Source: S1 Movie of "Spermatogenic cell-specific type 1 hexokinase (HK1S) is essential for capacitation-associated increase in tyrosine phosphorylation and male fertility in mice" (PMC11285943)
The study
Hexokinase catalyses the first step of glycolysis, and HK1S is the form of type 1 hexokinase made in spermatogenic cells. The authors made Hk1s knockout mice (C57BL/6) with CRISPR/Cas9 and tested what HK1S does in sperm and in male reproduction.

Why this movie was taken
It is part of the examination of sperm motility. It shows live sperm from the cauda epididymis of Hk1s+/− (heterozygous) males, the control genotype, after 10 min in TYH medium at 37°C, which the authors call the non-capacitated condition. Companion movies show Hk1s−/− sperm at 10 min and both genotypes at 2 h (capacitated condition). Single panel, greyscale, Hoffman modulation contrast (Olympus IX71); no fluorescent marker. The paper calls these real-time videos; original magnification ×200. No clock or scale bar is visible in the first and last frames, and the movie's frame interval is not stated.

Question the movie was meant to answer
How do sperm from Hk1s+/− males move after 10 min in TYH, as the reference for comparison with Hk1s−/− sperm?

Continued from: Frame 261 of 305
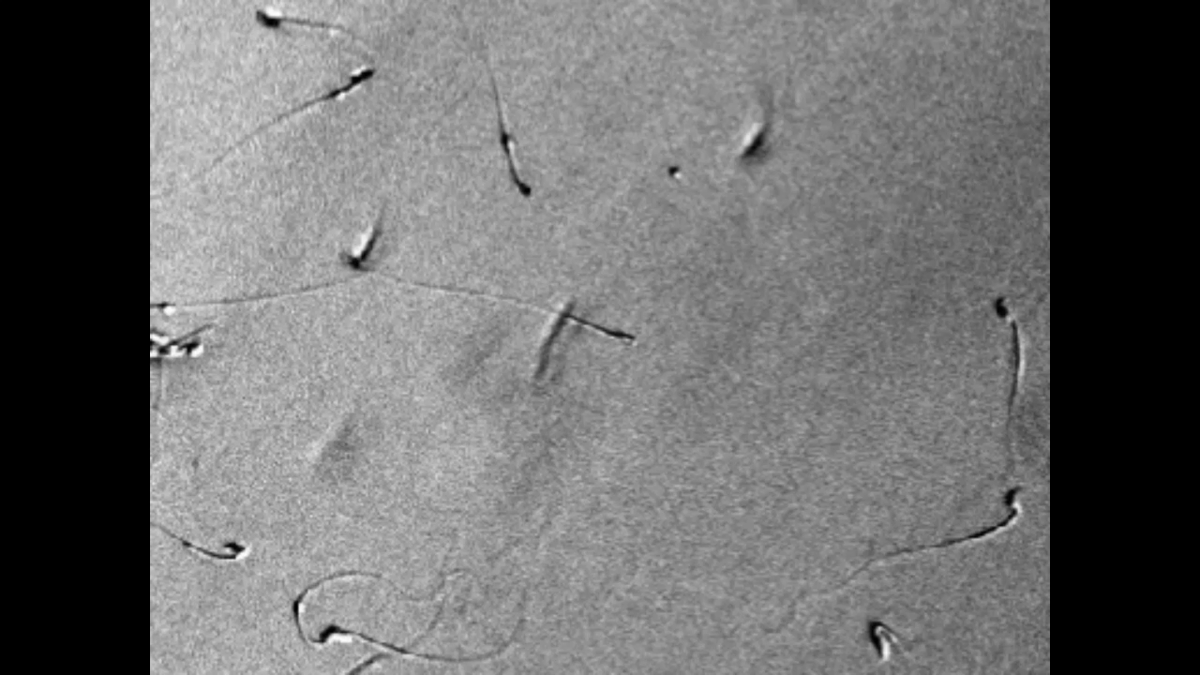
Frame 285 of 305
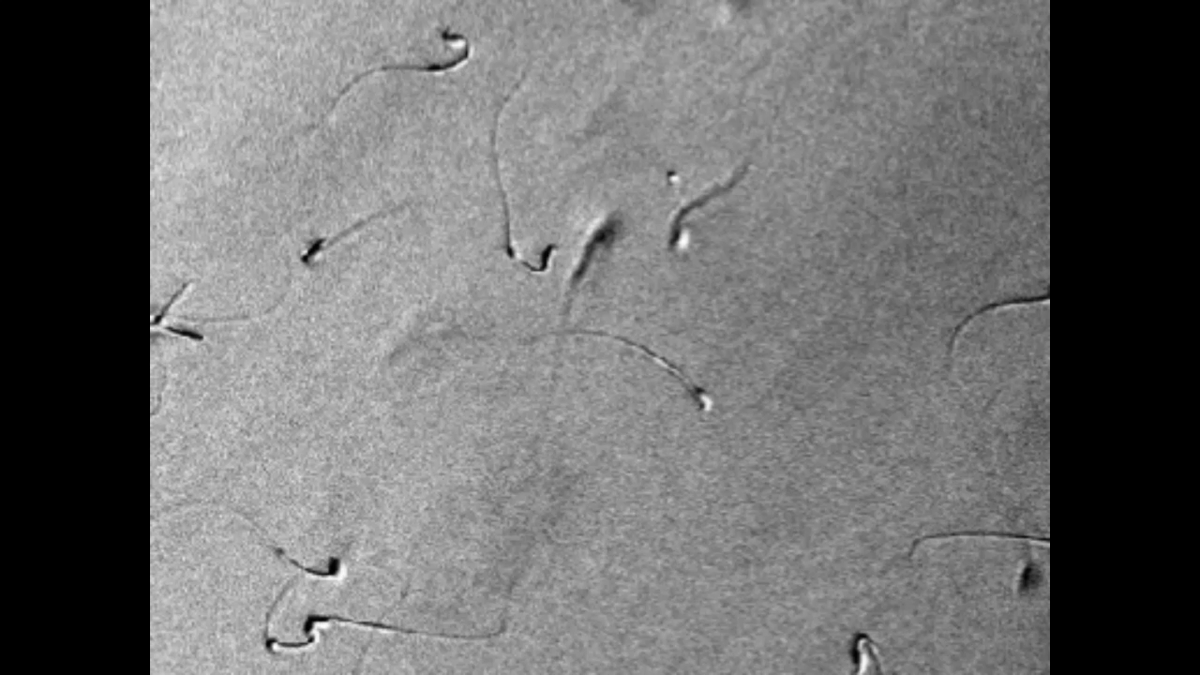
These control sperm keep turning alternating bends into progressive travel. In the topmost cell, the proximal bend hooks to one side, then the other, appears straight, and hooks both ways again while the cell gains about three head lengths downward. Opposite hooks look mirror-imaged, so rolling probably contributes and the beat's true symmetry stays unknown. The lower-left entrant advances farther still, alternately arching its midpiece. The round particle barely moves, even as the downward swimmer passes close by, so both gains are self-propelled.

The rightward swimmer and the blurred upward swimmer pull apart at their heads, leaving only tails crossed, as expected of overlap at different depths. Not every cell progresses: the bottom-edge cell mainly re-bends in place. At the left margin, straight shafts radiate from one junction and a sperm head swings around it without leaving, probably a small group of sperm stuck together.

The V-shaped object again slides only about a head length leftward, but its left limb folds more sharply close to the head region. I overstated restraint of the proximal region: it can bend, whether actively or pushed by the arriving entrant. Poor coordination or partial attachment therefore remains likelier than complete immobility.

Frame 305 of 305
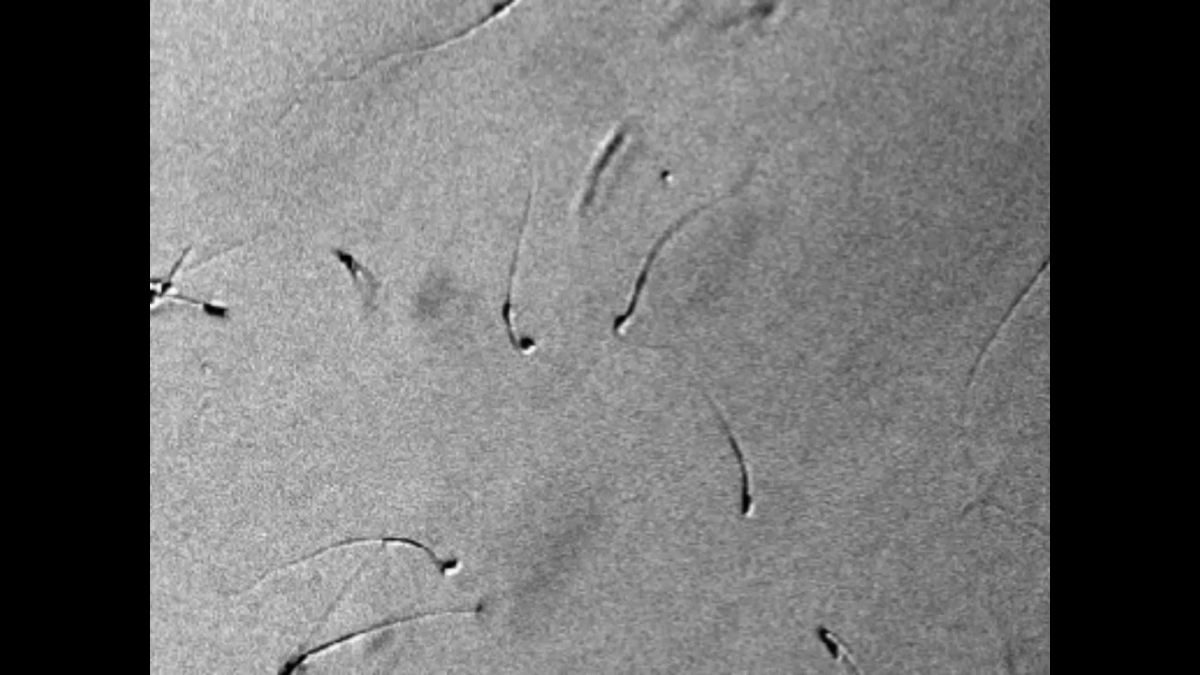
The control sperm end the movie as they have behaved throughout, turning alternating bends into progressive travel. The droplet-bearing cell that has swum down from the top hooks its proximal flagellum one way, straightens, hooks the other way and returns, while gaining about three head lengths downward. The lower-left entrant and the rightward swimmer each advance about four head lengths, the latter curving downward. Beside the nearly stationary round particle, two cells move in opposite directions, so both are self-propelled.

Progress still varies: the bottom-edge cell and the cell at mid-left mainly re-bend in place, and the group at the left margin stays joined, its free head still held at the common junction. Together, these samples support active, mostly progressive motility as the reference. They show a working ATP supply but not HK1S's share. Beat frequency is unreadable, and because rolling can flip a one-sided bend, whether any cell is hyperactivated is unresolved, though little would be expected this early.

The V-shaped object slides nearly two head lengths, mostly downward, with its two limbs still joined. It is weakly motile or being nudged by its neighbour, and whether it is two joined sperm or one two-tailed cell stays unresolved.

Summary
Mouse sperm swim when dynein bends the axoneme, a process that consumes ATP along the whole flagellum. In other work, mitochondria in the midpiece and glycolysis along the principal piece supply that ATP, with hexokinase starting glycolysis. Real times cannot be given because the frame interval is unknown. The 305 frames hold only about 65 distinct images, each usually repeated for four to six frames, so every hold is a repeated image rather than a pause in beating.

By frame 3 most of these control cells had re-bent, each at its own phase. By frame 53 most had advanced several head lengths on independent headings, while a small particle moved much less. Proximal bends that looked fixed repeatedly opened or switched sides: the lower-right hook by frame 53, the central curl between frames 138 and 140. Sperm crossed at frames 131–138 and met head-on by frame 221, then separated (by frames 179 and 252), so these encounters were not lasting adhesion. At frames 285–305 most were still progressing, although a few mainly re-bent in place. One V-shaped object stayed weakly motile throughout, and from about frame 252 a group at the left margin stayed joined.

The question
Hk1s+/− sperm at 10 min are vigorously motile and mostly progressive. Frames 14–53 and 92–179 show sustained travel against a nearly still particle, so the movie answers clearly for active, progressive movement. It answers only partly for beat pattern. Proximal bends are often deep and appear on alternating sides as the cells travel (frames 15–92 and 242–285). That could be true bend reversal, but opposite hooks often look like mirror images. In other work many mouse sperm roll in step with the beat, before and during hyperactivation, so a one-sided bend also shows on both sides (PMC4354980). Early, largely non-hyperactivated swimming is expected at 10 min but is not proved here. Beat frequency, speed and true symmetry cannot be measured without a frame interval, a scale and denser sampling. The movie also cannot show what HK1S contributes, because it contains no knockout cells and reports neither ATP nor glycolysis.

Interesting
1. The V-shaped object appears to have two flagella meeting at one head region (frames 92, 179 and 252) and gains little ground. One limb carries a swelling about a midpiece length from the head, probably a droplet rather than a second head. It could be two sperm joined at their heads or one two-tailed cell; I am fairly confident of two tails, but not of which. Stuck or bundled sperm also appear in the companion Hk1s−/− 10 min and control 2 h movies, so this need not reflect genotype. DNA and acrosome staining or electron microscopy would count the heads and nuclei. High-speed imaging would test whether its tails beat out of coordination or its surface is tethered.

2. Several sperm carry a swelling near the midpiece's end (frames 1, 14 and 140), probably a retained cytoplasmic droplet, common in mouse cauda sperm (PMC3796460). A cell followed from frame 227 to 305 progresses steadily with one, so a droplet need not block motility. I am moderately sure. Membrane staining with single-cell tracking could relate droplets to bending and speed.

3. The same cell alternates mirror-like hooks with straight, narrow views (frames 242–246, 261, 267–272, 281–291), which suggests rolling of an asymmetrically bent cell. I am only moderately sure, because real bend reversal would look similar at this sampling. Imaging at 100 frames per second or more, reading which cheek of the head faces the lens, would separate the two.

4. Some cells advance steadily while others mainly re-bend in place (frames 53, 285 and 305). Maturation, surface contact or energy state could differ; the variation is clear, its cause unknown. Tracking cells in deeper chambers, with a live ATP sensor, could separate these.

